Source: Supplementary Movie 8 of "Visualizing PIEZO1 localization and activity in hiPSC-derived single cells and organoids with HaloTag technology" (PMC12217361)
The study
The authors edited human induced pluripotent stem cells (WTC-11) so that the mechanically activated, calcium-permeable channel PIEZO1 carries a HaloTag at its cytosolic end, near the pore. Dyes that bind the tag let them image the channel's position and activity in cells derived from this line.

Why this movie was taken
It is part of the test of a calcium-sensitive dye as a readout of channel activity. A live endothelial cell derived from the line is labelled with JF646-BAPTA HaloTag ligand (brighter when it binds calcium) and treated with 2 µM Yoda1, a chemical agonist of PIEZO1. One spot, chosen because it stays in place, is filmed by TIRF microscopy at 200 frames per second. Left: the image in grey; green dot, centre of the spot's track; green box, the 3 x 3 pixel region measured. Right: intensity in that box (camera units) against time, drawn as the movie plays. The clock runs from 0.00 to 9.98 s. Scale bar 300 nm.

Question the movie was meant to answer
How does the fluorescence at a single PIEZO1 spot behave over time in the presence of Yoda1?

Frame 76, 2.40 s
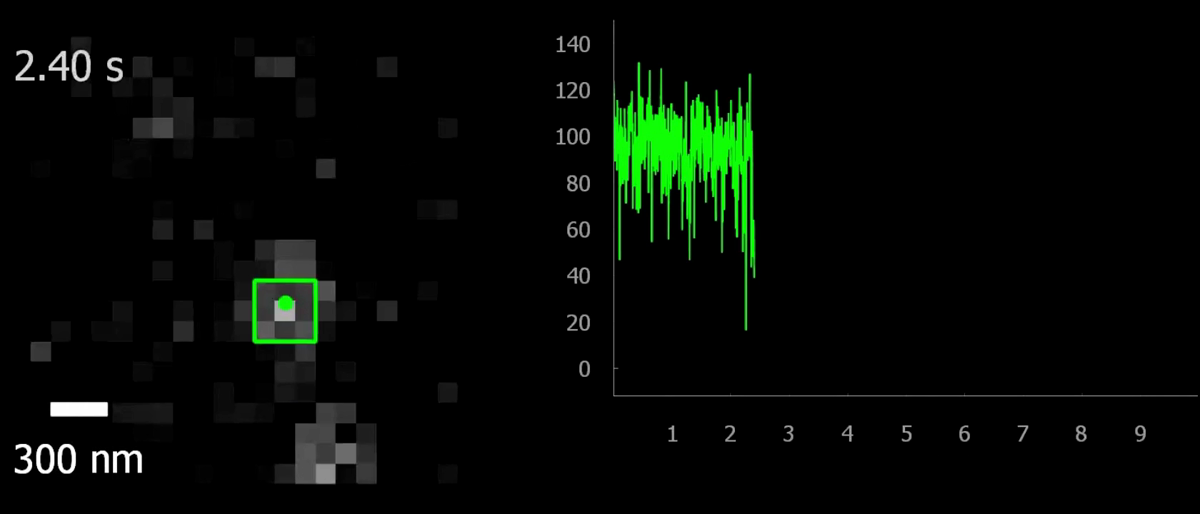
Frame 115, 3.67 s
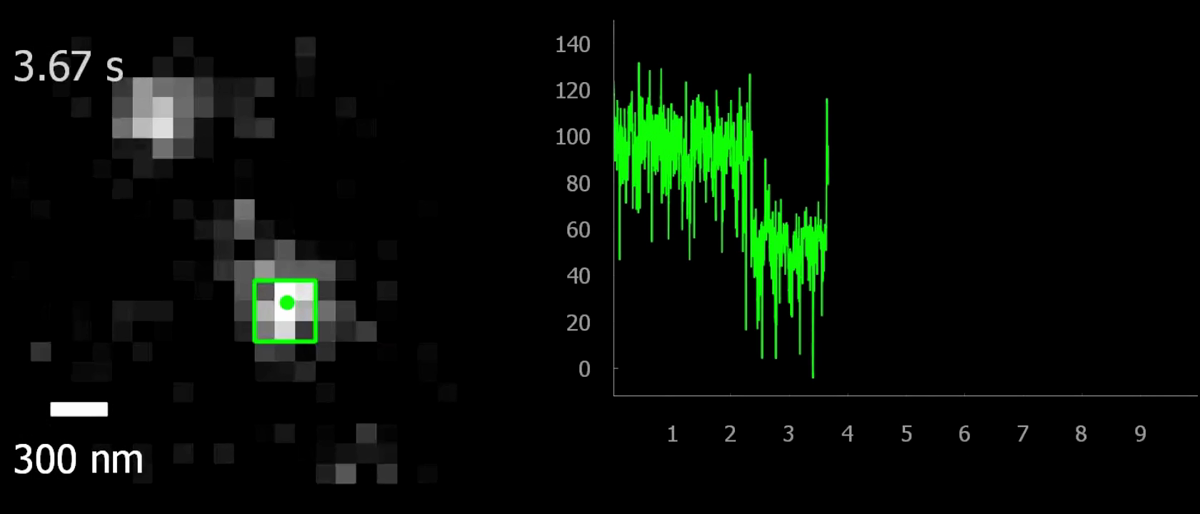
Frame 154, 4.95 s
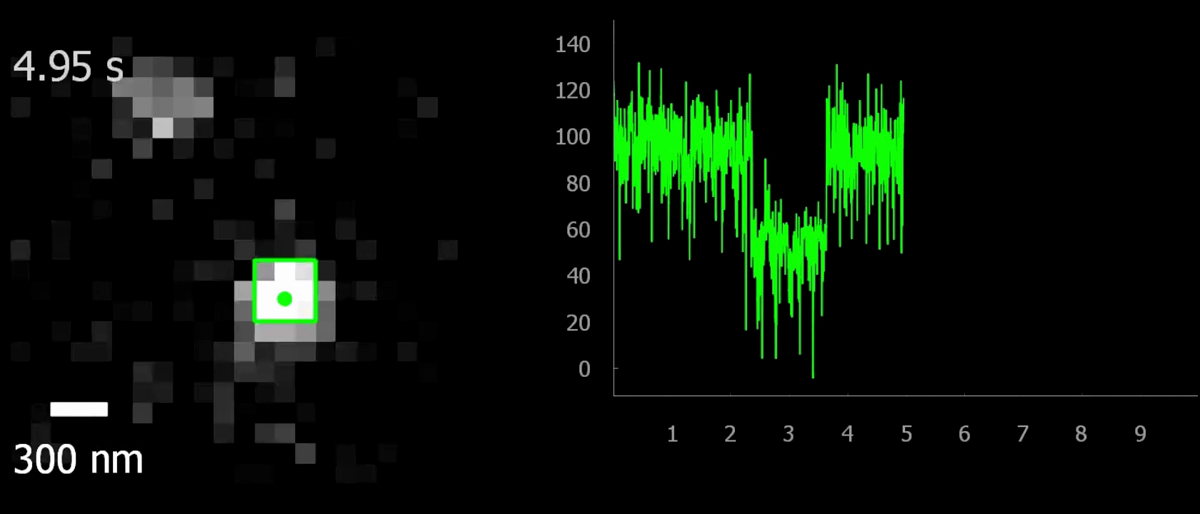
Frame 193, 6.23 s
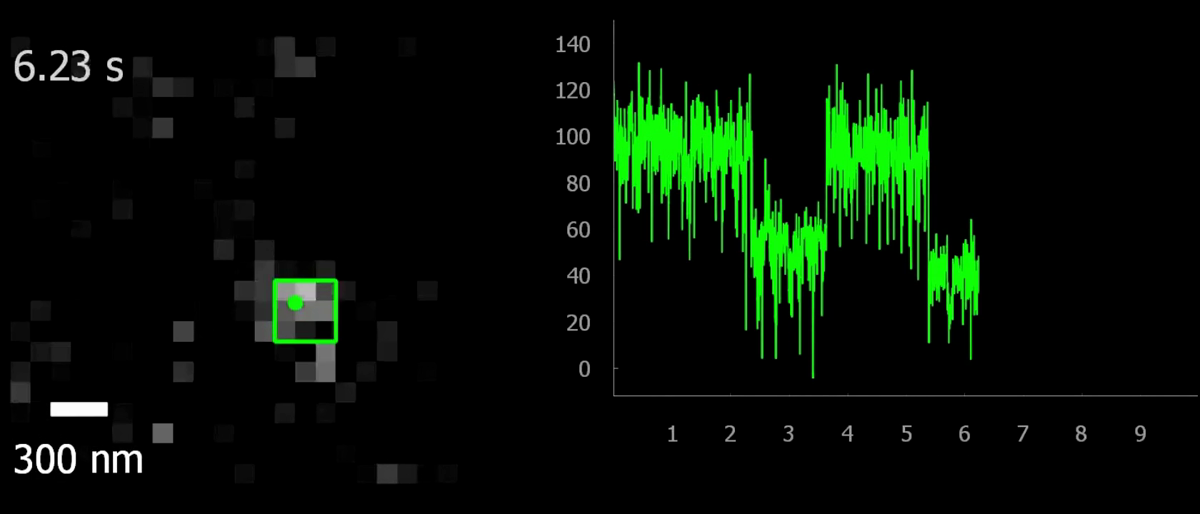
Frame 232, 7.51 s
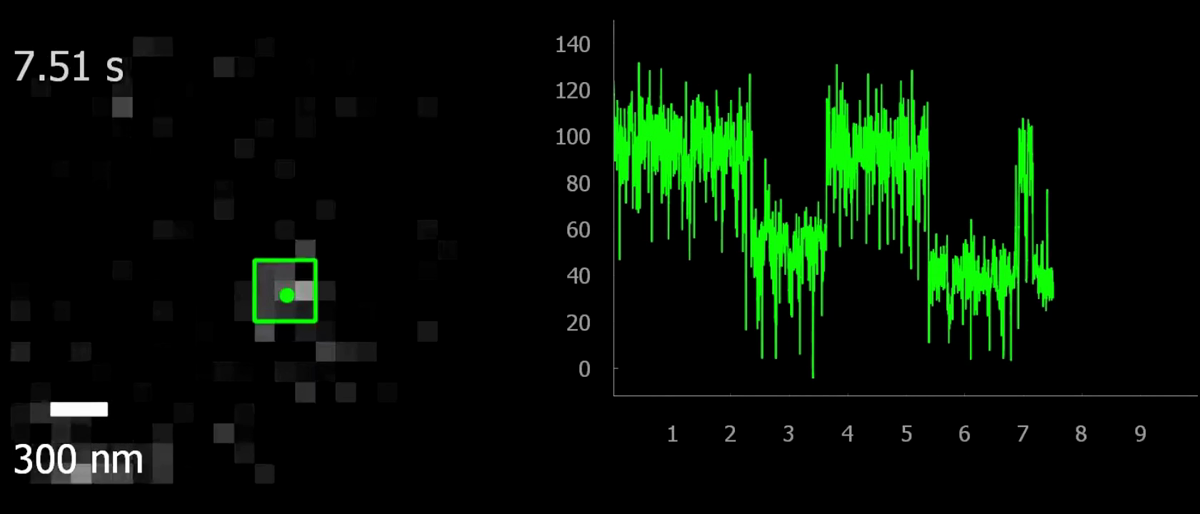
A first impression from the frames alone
The first low period is itself structured: it visits about 40, 70 and 55 units, and its lowest sublevel matches the second low period. Seen: between about 2.4 and 3.65 s the JF646-BAPTA band is not one plateau. It starts near 40, rises to about 70 near 2.65 s, sags to roughly 40 for about 0.1-0.2 s around 3.0-3.2 s, then returns to about 55 until the jump. The level near 40 is the one held from 5.4 to 6.9 s. This weakens the summary's reading of a steady slide from 50 to 40 to 35, because about 40 had already been visited and left. Inference: the spot may have several recurring levels, or the remaining sensor may be loaded to a graded extent as local calcium varies. A graded change over 0.1-0.3 s would be more calcium-like than millisecond blinks to full darkness. Unresolved blinks that lower the average are the main alternative.

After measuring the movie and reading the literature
First dim period varies; repeated level not shown
During its first dim spell one calcium-sensing dye spot on PIEZO1 really does change brightness for about a tenth of a second at a time, but two of its three apparent drops to the later dim level look like very short blackouts averaged in, and one drop cannot show that the level recurs.

Not tested, and needed: raw 200 Hz data, the null model on other plateaus, calcium-free medium and a calcium-insensitive dye. The count is one spot.

The question is whether the dim state of a PIEZO1 spot between 2.4 and 3.65 s is one plateau or several levels, one of which returns later. It matters because JF646-BAPTA on the channel is meant to report calcium entry.

Seen: the spell is not flat. Its middle value starts near 40 camera units, is near 65 for about 0.1 s (2.60-2.68 s), then runs near 53 with a sag to about 40 for 0.1 s at 3.0 s. The middle of a fast trace is pulled down by very short blackouts, so I also used the upper envelope, which they leave almost untouched. In 2 of 3 '40' episodes (2.42-2.54 and 2.74-2.80 s) it stays at 59-65 while the lower envelope falls to 21 and 6; single frames in the first read 49-58. These look like averaged blackouts. The second low period is dimmer throughout: upper 49, lower 31. Only the 3.0 s sag comes close, with an upper envelope of 52. One visit of 0.1 s cannot show a recurring level, so the objection to a slide from about 53 to 39 to 37 is weakened, not settled.

Against a simple reading: one level plus blackouts and shot noise fails. Its upper envelope almost never varies as much as observed over the whole spell, and never falls as low as the 3.0 s sag. So partial changes are likely real, though the noise model was not validated on other plateaus, and the second low period varies almost as much (24.6 against 27.1). The sag was not segmented by change points, but that method also missed a visible dip at 5.7 s.

Cause, untested: this dye bleaches in steps and blinks to darkness even in saturating calcium, and fixed HaloTag without a channel shows level changes. A few dyes with unresolved blinks is my preferred account. Graded calcium loading remains possible, but the authors expect saturation near an open pore. A 0.1 s duration does not separate the two. Focus or height change of this one spot is not excluded.

The paper plots what appears to be this trace (Fig. 3F, G), reports multiple levels and suggests clusters. It enlarges only 5-8 s. What is left is one or two brief partial levels in one spot. Movie 9 varies within its low band too, but that spot moves.

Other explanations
Graded calcium loading of the remaining sensor (about 20%, untested). For: intermediate intensities for about 0.1 s that dark blinks do not give; unbinding time of 10-30 ms would follow such changes. Against: the authors expect saturation beside an open pore (Kd 0.14 uM, more than 15 uM calcium); 0.1 s also lies within reported blink times.
Two or more channels, or PIEZO1 substates (about 10%). For: authors suggest clusters; patch clamp reports substates. Against: no recurring level shown; a saturated dye would hide substates (inference).
Height, focus or drift of this spot (about 15%). For: authors name axial position for amplitude differences between puncta; the neighbour moved about 0.7 px across the movie. Against: no box-row effect or clear common mode. Not excluded for one spot.
One level + dark blinks + shot noise: rejected for all of L1, and for the sag's upper envelope after 2.82 s, given the unvalidated noise model.
Illumination: unlikely. This spot and the neighbour fell in the same movie frame at 2.40 and 5.39 s, but not at 3.65 s; noticed post hoc, cause unknown.

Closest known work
PMC12217361 (source, opened): same trace, multiple levels stated and plotted; no segmentation of the first low period.
PMC13192893 (opened, passages; 2026 CRAC preprint): nearest independent work. Same dye on HaloTag; stepwise bleaching and blinking to full darkness that confound gating. Differs: Orai1, 10 ms exposures, voltage clamp; the passages read do not report 0.1 s partial levels.
PMC11007442 (opened, abstract and introduction): electrical PIEZO1 substates, not optical.
PMC10769387 and PMC10821931: seen in search, not opened.
Left as new: only one or two partial-intensity episodes of about 0.1 s in one spot.

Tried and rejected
1) First y-axis scale missed the '140' label; corrected. 2) Image samples: lag-1 correlation 0.24 (p 0.045) in L1 and 0.20 (p 0.057) in L2; weak and no different. 3) Box jumps: no effect in L1. 4) Common mode: none clear. 5) Different emitter in L1 and L2 by centroid: 0.5 px in a wide window shrank to 0.1-0.2 px; permutation p 0.001 favours a shift but is not trusted because the neighbour drifts about 0.7 px and a diffuse streak biases centroids. 6) Removing floor-touching columns is not an independent test: it discards the whole 2.42-2.54 s stretch. 7) Change-point silence at 3.0 s is not evidence, since the method also misses the 5.7 s dip. 8) My earlier statement that one level nearly suffices after 2.82 s is withdrawn.

